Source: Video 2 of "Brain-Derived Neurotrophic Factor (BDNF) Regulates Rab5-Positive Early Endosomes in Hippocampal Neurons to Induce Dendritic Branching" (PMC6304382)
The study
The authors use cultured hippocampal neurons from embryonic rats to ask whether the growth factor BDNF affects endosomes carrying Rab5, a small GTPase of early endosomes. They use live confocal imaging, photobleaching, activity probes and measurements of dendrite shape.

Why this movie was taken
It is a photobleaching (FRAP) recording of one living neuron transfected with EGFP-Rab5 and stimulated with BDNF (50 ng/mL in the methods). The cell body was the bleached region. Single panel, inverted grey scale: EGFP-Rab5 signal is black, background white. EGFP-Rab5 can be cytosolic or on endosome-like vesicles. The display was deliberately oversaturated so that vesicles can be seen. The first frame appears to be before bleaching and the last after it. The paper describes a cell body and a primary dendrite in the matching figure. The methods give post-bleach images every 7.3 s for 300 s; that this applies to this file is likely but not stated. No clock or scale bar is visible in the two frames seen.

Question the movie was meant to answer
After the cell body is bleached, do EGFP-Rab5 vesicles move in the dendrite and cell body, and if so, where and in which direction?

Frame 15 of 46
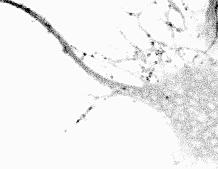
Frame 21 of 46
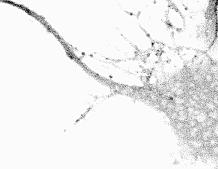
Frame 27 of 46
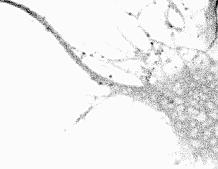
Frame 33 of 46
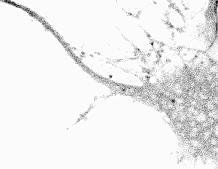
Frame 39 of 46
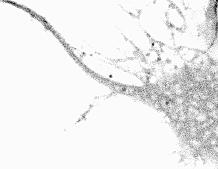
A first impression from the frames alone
A fixed punctum off the shaft gains Rab5 signal while neighbouring puncta fade. The spot is faint around frames 12-16, clearly darker by frame 19, and one of the darkest objects by frames 37-46, without moving. Over the same period the beads on the neighbouring thin process and the cluster beside the soma fade under the same illumination, so uniform imaging bleaching cannot explain both. It lies near where a delicate arched filament stood before the bleach, so it could sit in a filopodium or a spine-like head. It may be an anchored endosome recruiting Rab5 from the soluble pool or receiving vesicles, which would be local early-endosome growth outside the shaft. Refocusing of one object is the main alternative.

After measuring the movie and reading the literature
A dot beside a dendrite suddenly brightens
In one nerve cell, one small fluorescent dot just outside a dendrite doubles in brightness within a single frame and then brightens slowly while most other dots fade; the cause is untested, and the dot moving into focus explains it as well as growth of an endosome.

The deciding tests (z-stack, membrane marker, raw unclipped intensity, bleaching the dot alone) cannot be run on this file, so the cause stays open. What follows is one dot in one neuron.

After the cell body is bleached, a dot of EGFP-Rab5 just outside the primary dendrite becomes brighter while most other isolated dots fade. Its display signal goes from 481 in frames 9-14 to about 1290 at the end, a ratio of 2.6 against a median of 0.67 over 82 puncta. The authors' separately encoded Video 3 of the same recording agrees.

The first description needs correction. The dot is flat over frames 9-17, doubles between 17 and 18, then creeps upward. It is the only 1 of 82 puncta with a lasting upward step of that size. It is also not fixed: it wobbles and ends 1-2 pixels away. And 13 of 82 puncta, not one, show ratios above 1.3, mostly beside the soma.

Before the bleach a looped, restless filopodium ended here, with a blob at the later position in frame 8, and the place held more signal than the dot ever regained. The black level is clipped. Slightly blurring the later dot and clipping it gives roughly the early dot. I therefore lean, at about 40%, to a filopodial knob or its cargo moving into focus or rounding up. That movement in depth is inferred.

Several measurements go against this. The dot had already shifted by frames 15-16 without brightening; its width did not shrink; the slow rise is unexplained. The locality is also not perfect: the median of 19 comparison beads is 0.95 across the step, but one more than doubled, briefly.

Vesicle arrival (20%) fits the step and has precedent in the authors' Fig. 3, but no donor is seen; the passing red vesicle is one frame late. Exchange from cytosol is known from MDCK cells and could serve the slow phase beside a steady shaft, not the step. Detached debris remains possible, since no neck is visible.

Neither of two comparable movies, Videos 4 and 5, gave such an off-shaft dot (0 of 2). Fig. 4C shows the dot unlabelled; Figs 2, 3, 5 and the supplements do not show this recording. The nearest known result is the source paper's own static endosome regaining signal on the shaft. Only the off-shaft location is left as new.

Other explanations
(a) Arrival or fusion of another Rab5 vesicle, about 20%. FOR: abrupt lasting doubling; precedent for a static endosome gaining signal from a mobile one in the source paper. AGAINST: no donor resolved at frames 17-18; the red-tracked vesicle is under the spot at frame 19, one frame after the jump, and goes on to the soma. At about 6 s/frame (inferred from Fig. 4C labels) a fast arrival could be missed.
(b) Exchange of cytosolic EGFP-Rab5 onto an anchored endosome (first reader), about 20%, mainly for the slow phase. FOR: spot brighter than the shaft beside it, which stays about 62-69 (83 at frame 18, 108 at frame 10, vesicles passing), so not simple filling from the shaft; Rab5 exchanges on endosomes in MDCK cells. AGAINST: one-frame step, no rise in frames 9-17.
(c) Whole-field refocus or rescaling, about 10%. AGAINST: 17 of 19 beads change by less than 1.27x upward and the median is 0.95; constant background. FOR a contribution: high-frequency contrast of beads falls slowly, so slow focus drift is not excluded.
(d) Detached debris or another cell's process, about 10%. No neck is visible (gap 13-16, equal to the spot's opposite wing); the earlier filopodium here argues for this neuron.

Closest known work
Nearest: PMC6304382 (source; figures and passages opened), static bleached Rab5 endosome on the shaft regains signal by receiving a mobile endosome. Same: near-stationary Rab5 punctum gains signal. Differs, and all that is left as new: the spot lies off the shaft at a former filopodium, with no donor seen, n=1. 
PMC8106955 (passages opened): MDCK single-endosome FRAP, 78% mobile EGFP-Rab5, exchange with cytosol; non-neuronal, enlarged endosomes. 
PMC2724476 (passages opened): GFP-Rab5 in hippocampal neurons, about 0.5 um vesicles, large ones in knockout mostly stationary, fusion inferred; no off-shaft brightening in passages read. 
PMC3788765 (passages opened): dendritic filopodia protrude and retract; no Rab5 in passages read. 
PMC6385319 (passages opened): axonal Rab5 endosomes from stationary to processive. 
Not opened: PMC5624785, PMC2808209.

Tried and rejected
Uniform bleaching or lateral field drift. Codec artefact (Video 3). First Video 3 registration failed because the search range was too narrow (0.65); redone in a check. Soluble filling from the shaft. Delivery by the red vesicle: one frame late. Visible neck: none. My earlier statement that no comparison bead jumps was wrong: 1 of 19 did, transiently. My earlier statement that step and shift coincide was too strong: movement began by frames 15-16.

